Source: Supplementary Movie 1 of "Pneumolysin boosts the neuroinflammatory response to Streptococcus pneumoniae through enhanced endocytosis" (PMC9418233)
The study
The authors expose mixed cultures of primary mouse glia (astrocytes and microglia from newborn C57BL/6 cortex) to lysates of Streptococcus pneumoniae, and study endocytosis and inflammatory signalling.

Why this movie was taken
It is part of the live endocytosis assay. Both panels show glia given lysate of wild-type D39 pneumococci (equivalent to 10^7 CFU/ml). Left: D39 + mock (no dynasore). Right: D39 + dynasore, a dynamin inhibitor (10 µM, 30 min pretreatment, then kept present). The membrane dye FM4-64 fluoresces more strongly once taken up into acidifying vesicles. Intensity is shown in the Fire colour table: black, blue and purple are low; orange, yellow and white are high. In the matching figure, the brighter cells are microglia and saturated cells are masked; the outlined black patches here are probably that mask. Printed clock 0 to 52 min, 14 frames, so about 4 min apart if evenly spaced. The exact moment of lysate addition is not stated. No scale bar; the default objective was 10x.

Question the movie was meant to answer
How does FM4-64 fluorescence behave over time in lysate-exposed glia, with and without dynasore?

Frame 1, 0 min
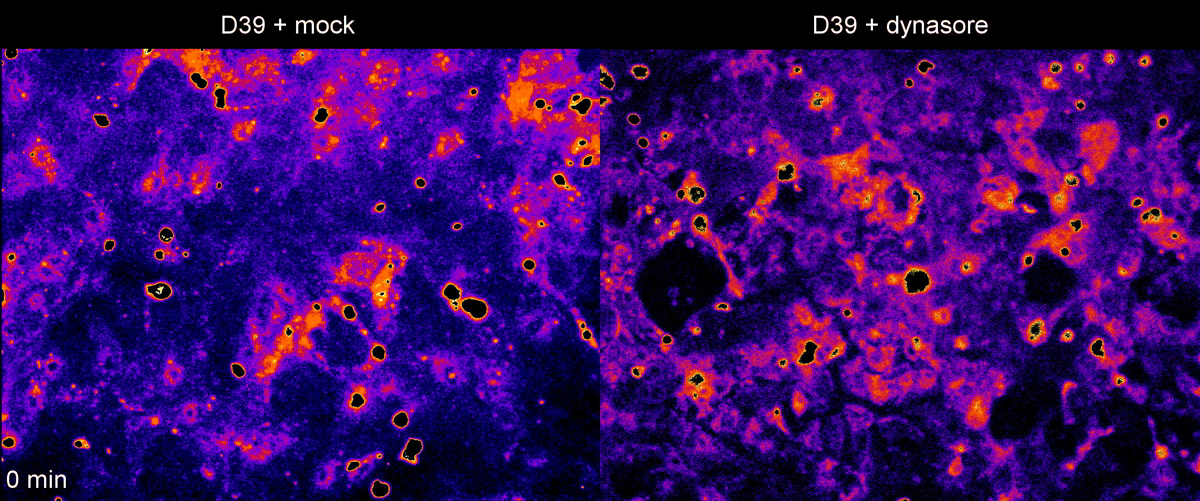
These are mixed cortical glia: astrocytes form a spread, low-signal sheet, and microglia, the compact phagocytes, probably account for most of the bright bodies. FM4-64 inserts into the outer leaflet of the plasma membrane, and endocytosis carries it inward. Dynamin normally constricts and cuts the necks of clathrin-coated and some other pits; dynasore blocks its GTPase activity, although macropinocytosis and other dynamin-independent routes can continue. Pneumococcal lysate supplies cell-wall fragments and, in wild-type D39, probably the pore-forming toxin pneumolysin, so membrane repair as well as receptor-driven uptake could alter traffic. The experiment asks whether dye accumulates in lysate-exposed glia and how much of that needs dynamin.

At time zero both cultures already hold dye. In the mock culture, small puncta and patchy clusters lie over a diffuse astrocyte background, which fits some dye already in vesicles. In dynasore, cell bodies stand out, several as rings around a dim centre, probably cytoplasmic membranes surrounding an unstained nucleus, and one strongly stained cell extends a long, thin process, as a microglia might. Saturated, masked bodies occur in both, so dynasore has not left cells unstained. Because the two fields start with different cells and staining, each one's change over time will say more than its starting brightness.

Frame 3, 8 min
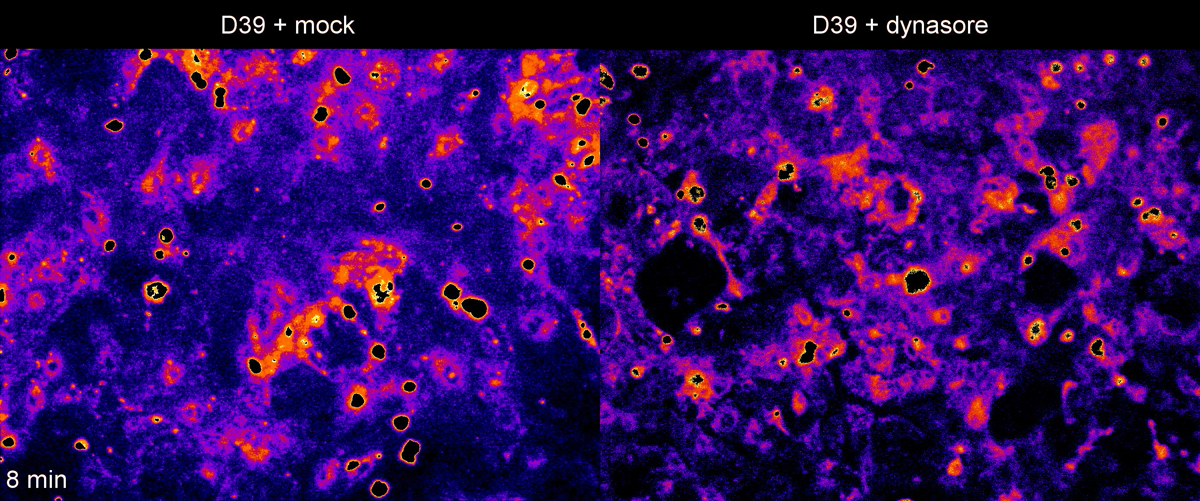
A few mock glia add dye to compartments that were already stained, as expected if endocytosis continues and carries membrane into acidifying vesicles. The gain is concentrated in the central cluster, where a saturated patch spreads through 4 and 8 min, and in the elongated cluster beside it. Across the whole sheet the signal barely rises, and part of the thin sheet dims at 4 min. That dimmer region has straight borders, so it is probably an imaging change rather than cells losing dye. A diffuse patch in another dye-rich cluster is bright only at 4 min, probably an out-of-focus floating body and not uptake. The lasting local gain could reflect more internalised membrane, stronger acidification or both.

The dynasore culture loses signal instead, about 14% of its mean displayed intensity by 8 min. The diffuse sheet between cells fades most, while the stained bodies dim only slightly. This fits a block of new uptake with most older dye retained, although bleaching, a focus shift or dye leaving the surface membrane could also lower the signal. The large gap looks wider only because its surroundings fade; its edge stays in place, so the sheet is not visibly retracting there.

Some saturated bodies shift or appear at new places in the mock culture, and a pair appears beside a stained cell under dynasore at 4 min. These are probably mobile microglia or loose rounded cells, so their arrival is not by itself evidence of uptake.

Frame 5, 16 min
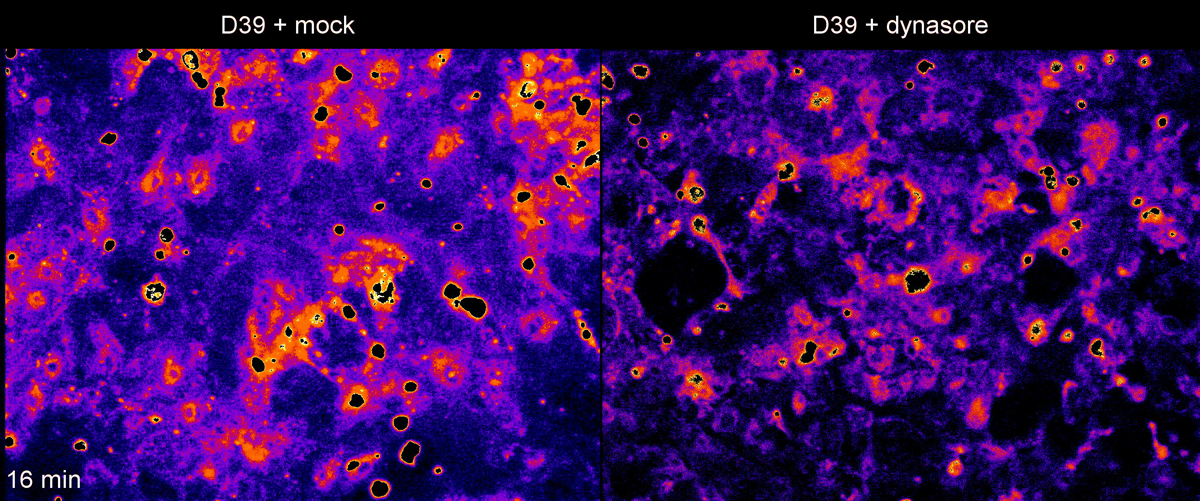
Uptake in the mock culture has spread from a few clusters to most of the glial sheet. Cells that lagged at 8 min now join in: several gain a stronger ring around an unstained nucleus, and the spread cytoplasm between them, probably astrocyte, rises at both 12 and 16 min in similar steps. Perinuclear gain fits endosomes carrying dye inward to late endosomes and lysosomes, though single vesicles are not resolved. The gaps remain the dimmest places but they brighten too, by roughly half as much as the well-stained cytoplasm. Part of the rise is therefore probably haze, dye in the medium or surface membrane, or a focus change, with cell-associated loading on top.

Under dynasore, the process-bearing cell and the other stained bodies keep their shape but lose some signal, and the weak sheet between them fades further. Older dye is therefore only partly retained, with little net new uptake; bleaching or recycling of dye to the surface could cause the loss. The large gap keeps its outline, so its border is not retracting.

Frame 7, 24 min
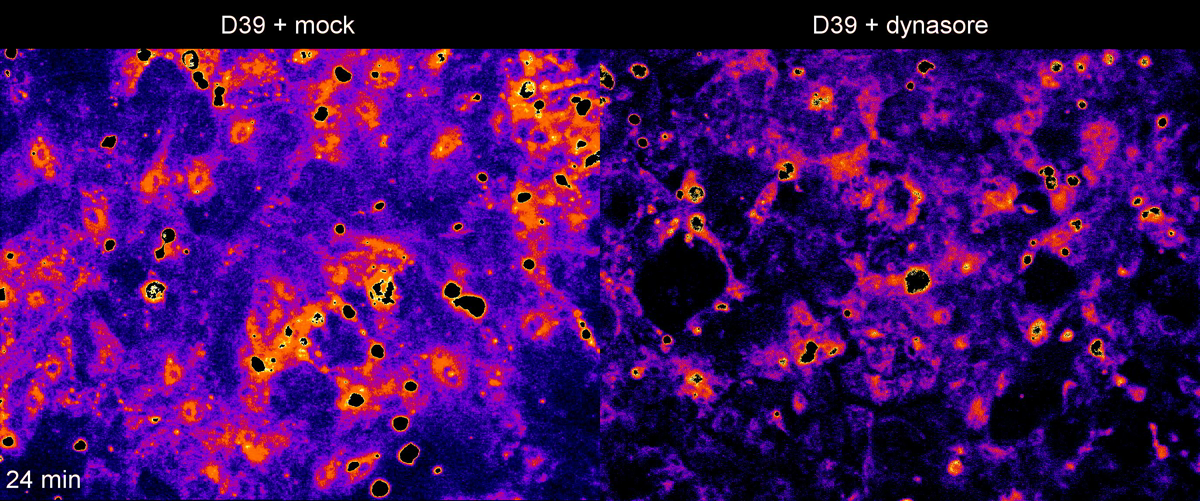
The mock glia keep accumulating dye, now mostly by filling in cells and sheet that were already staining. The signal barely changes by 20 min, then rises at 24 min in the perinuclear rings, in the cell patch at the left edge and in the spread cytoplasm, probably astrocyte. This fits continued delivery into endosomes and lysosomes, with lagging cells catching up. The cells stay in register, so the step is not caused by movement of the field. The bare gaps brighten less than the sheet, but they do brighten, and softer focus may add some of the diffuse gain.

One saturated body leaves its place by 20 min and a similar one appears several nuclear diameters away. If it is the same body, it moved that far within 4 min, probably too fast for crawling, so a loose cell is more likely than a migrating microglia. Two others become joined by a narrow bridge, perhaps through contact or a short process.

Under dynasore, most cell bodies, the long process and the large gap change little. A small stained body appears beside the process-bearing cell at the gap's margin by 20 min and is still there at 24, probably a loose or mobile cell. One narrow strip of cytoplasm elsewhere brightens slowly, so loading is not zero everywhere. The difference between cultures now grows mainly through mock gain, consistent with dynamin-dependent uptake, although dynasore also lowers membrane cholesterol and disturbs lipid rafts independently of dynamin in other cells (PMC4396812).

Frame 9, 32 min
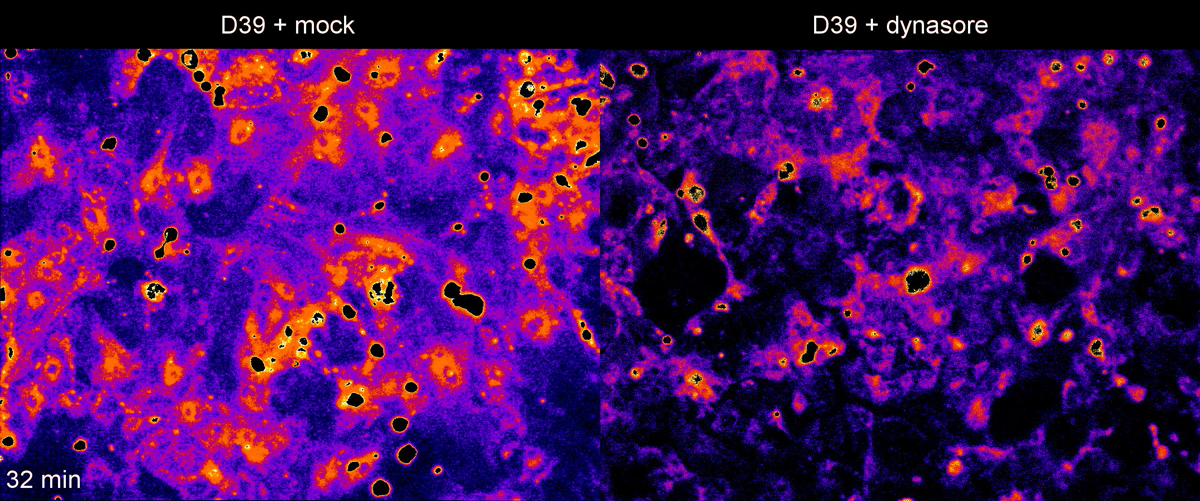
The mock glia are still loading dye, with no plateau yet. Perinuclear cytoplasm and the surrounding sheet gain by 28 min and more by 32, especially in the upper culture and among the lower cells. Stained rings thicken around still-dim nuclei, as expected if membrane keeps reaching a crowded endosome-lysosome region. The broader haze could include dye in surface membrane or slight defocus; the sparse gaps remain the dimmest areas although their signal creeps up as well. Two saturated bodies that lay in contact from the start now form one continuous saturated shape, because the rim between them has filled with signal.

Under dynasore, the main event is mechanical. Between 24 and 28 min the thin cytoplasm roofing the large gap pulls away, so the gap abruptly extends between the process-bearing cell and its neighbour. Both cells reshape together: the first body saturates and then stretches along the line of its process, and the second narrows into a compact body with saturated spots. They probably recoiled when a shared sheet or adhesion gave way, which would pile membrane and older dye into a smaller area. New dynamin-independent uptake could add to the gain but is not needed to explain it. Pneumolysin makes cultured astrocytes retract within about 30 min in other work (PMC3210454), so the lysate may have triggered this, but one event cannot show that. Across the rest of the dynasore sheet there is still little net loading.

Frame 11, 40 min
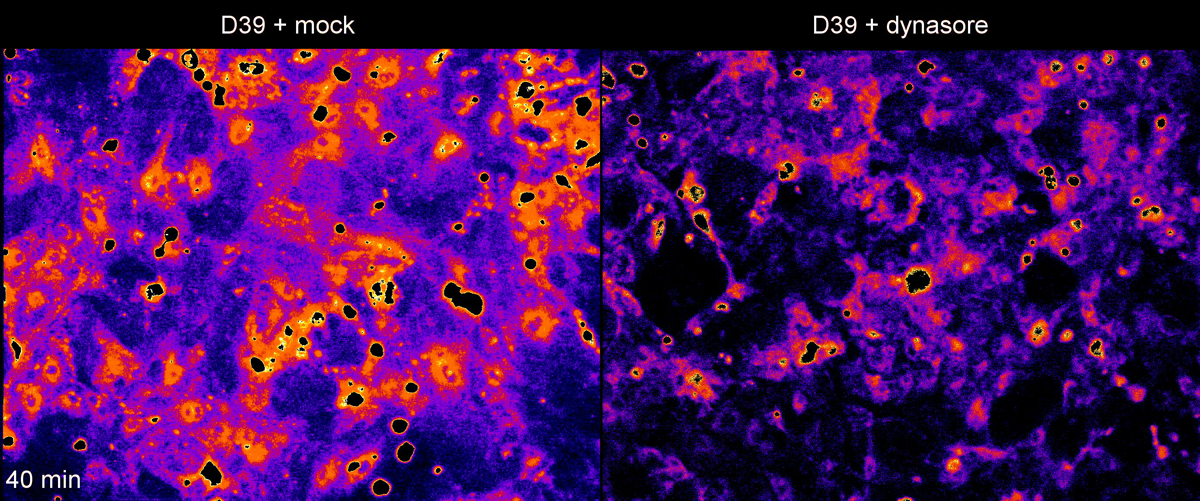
Dye loading in the mock culture is now concentrating in individual cells, while the rest of the sheet gains more slowly than before 32 min. In one cell in the upper dye-rich cluster, a few saturated specks at 36 min become large patches by 40. The patches intensify in place, which favours dye concentrating in that cell's vesicles over a loose cell arriving, and it may be a microglia. Near the left-centre, an irregular body that was already saturated changes outline and extends short processes without clear net gain, more like the mobile surface of a microglia than new loading.

A cell near the lower edge, which had been brightening in place, saturates almost completely between 32 and 36 min, and its short processes light up as well. A body moving in is therefore unlikely. It may be a phagocyte whose accumulated dye finally passed the display limit, or a cell whose membrane was breached, perhaps by pneumolysin, letting dye reach internal membranes.

At 40 min the streaked sheet above the central cluster brightens suddenly inside a sharply round area, while the sheet just outside it hardly changes. That shape crosses cell borders, so an out-of-focus floating body is a better explanation than synchronous uptake.

Most dynasore-treated cells change little. The reshaped cells beside the large gap hold their new forms, and the narrow strip of cytoplasm that has been brightening gains a little more. Loading is therefore local, with no general escape from inhibition.

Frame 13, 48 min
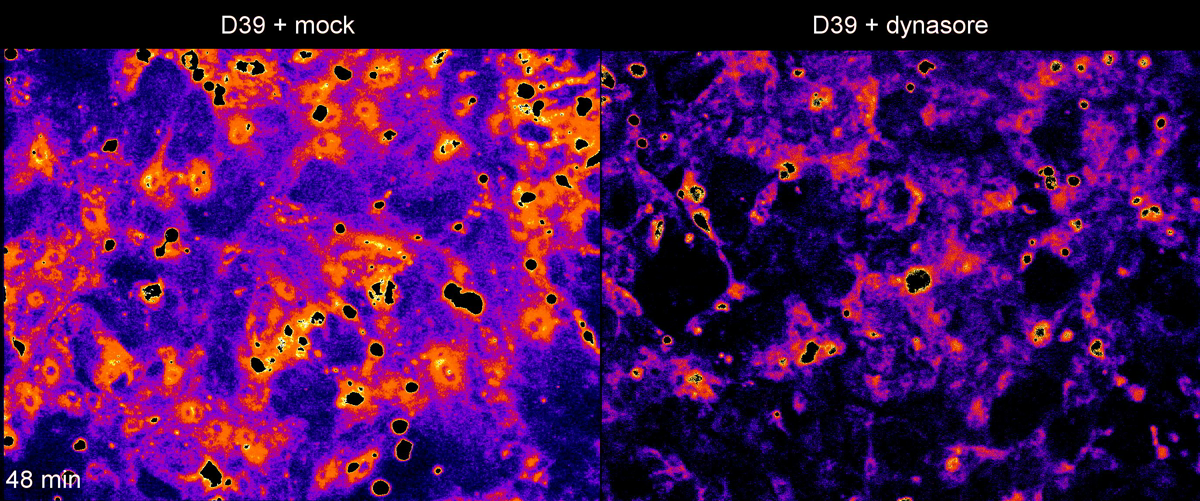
The mock glia go on concentrating dye in particular cells while the thin sheet around them nearly levels off. Perinuclear rings hold or strengthen from 44 to 48 min. New saturated specks appear near the nuclei of the paired cells below the upper-left process, bright points form in the broad angular cell at the lower left, and more fill the elongated dye-rich cluster. This fits membrane and vesicles being carried inward into late endosomes and lysosomes.

The sheet in the upper middle looks as if it loses dye at 44 min, but only the round area that flared at 40 min darkens, returning to the level of the sheet around it. The floating body has most likely moved away, so this is not dye leaving astrocytes. Elsewhere the sheet rises very slightly, with only small patches dimming. Slower gain could mean that dye delivery and recycling are approaching balance in the spread cells, though the movie cannot separate these.

Two small saturated bodies appear by 48 min, one beside a ring-stained cell on the right and one near the central cluster, probably loose or mobile cells arriving.

Most dynasore-treated cells barely change, including the long process and the saturated body beside the large gap. Many stained bodies are dimmer than at the start, while the brightening strip keeps its gain. They show no general perinuclear loading like that in mock, so the block largely holds.

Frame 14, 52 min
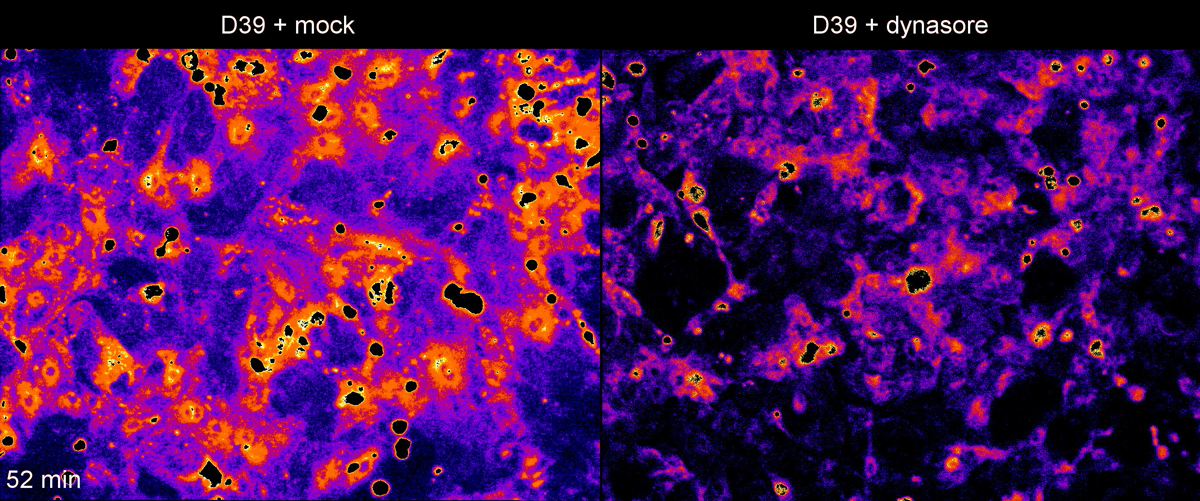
The mock glia are still concentrating dye into discrete compartments, with no plateau by the end of the movie. The broad angular cell at the lower left, which held a few bright points at 48 min, now carries many, several of them saturated. A ring-stained cell to its right and other neighbours gain bright specks beside their nuclei. The thin sheet around them rises only slightly, much less than these puncta, so a general rise in surface dye cannot account for the cells' gain. Dye is probably gathering in late endosomes and lysosomes, although sharper focus could make puncta stand out and acidification could add to the signal.

Most dynasore-treated cells again change little. Near the lower edge, however, a compact saturated body appears exactly over the dim nucleus of a weakly ring-stained cell, while the cell's outline remains. A rounded cell may have landed on it, or the cell's membrane may have been breached so that dye suddenly reached its nucleus and internal membranes. With a single frame the two cannot be told apart.

Over 52 min the mock culture loads progressively. The dynasore culture shows little net loading: its initially stained bodies lose about a quarter of their displayed signal, offset by gains in a few cells. This is consistent with largely dynamin-dependent uptake. Without a lysate-free culture here, the movie cannot show how much of that uptake the lysate causes.

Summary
The glia take up FM4-64 by internalising surface membrane; the dye then gathers in acidifying endosomes and lysosomes. Both cultures hold dye at 0 min. In the mock culture, the central clusters gain first (4 to 8 min), and most of the sheet joins at 12 to 16 min, pauses at 20, then rises again to 32. By then stained cytoplasm surrounds many dim nuclei. From 36 to 52 min the sheet gains slowly while individual cells develop saturated spots, many beside the nucleus. A round flare over the upper-middle sheet at 40 min is gone by 44, so it was probably a floating body and not uptake or loss. Uptake is uneven between cells and shows no clear plateau.

With dynasore, the mean signal falls by about a fifth by 16 min and then stays nearly level. That level mean hides opposite changes: most initially stained bodies keep dimming, while patches of sheet and a few cells gain. Between 24 and 28 min the thin cytoplasm at one margin of the large gap pulls away, and the cells on either side become compact or stretched and more saturated. Dynasore probably blocks pinching-off of many endocytic vesicles, leaving little net loading.

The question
FM4-64 signal rises progressively over 52 min in lysate-exposed glia without dynasore, to nearly twice its starting mean on the display scale. With dynasore it falls early and then stays low, apart from local gains. The 0, 16, 32 and 52 min frames show this divergence best. The movie answers the descriptive question clearly for these two fields, but the mechanism only partly. The loading is consistent with largely dynamin-dependent endocytosis, yet acidification, haze, focus and bleaching could contribute. Some changes follow straight borders, so exact gains in individual regions are uncertain. Dynasore may also weaken the stimulus itself: at 10 µM it protected other cells from toxins related to pneumolysin by lowering cholesterol, independently of dynamin (PMC4396600). The fields start with different staining, and masked pixels hide further gain in the brightest cells. Without a lysate-free culture, the movie cannot show that lysate drives the uptake.

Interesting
First, late loading concentrates in particular mock cells, notably the angular lower-left cell at 48 to 52 min. These cells may have faster uptake or more lysosomes. The pattern is clear; cell type and compartment are uncertain. Iba1, GFAP and LAMP1 staining, with bafilomycin to block acidification, would test this.

Second, dynasore-treated cells at the large gap reshape within 4 min, and local signal rises as they do. Recoil after a sheet detached could concentrate old dye without new endocytosis. I am confident of the reshaping and unsure of its trigger. A membrane-GFP label and volume imaging, with pneumolysin-deficient lysate as a comparison, would separate recoil from uptake.

Third, some cells fill abruptly. A mock cell near the lower edge brightens in place and saturates by 36 min, and a dynasore cell has a saturated body over its nucleus at 52 min. The first may be steady uptake passing the display limit; either could be a breached membrane, and the second could be a rounded cell landing. These two events are only suggestive. A membrane-impermeant nuclear dye, a microglial reporter and pneumolysin-deficient lysate would distinguish the explanations.

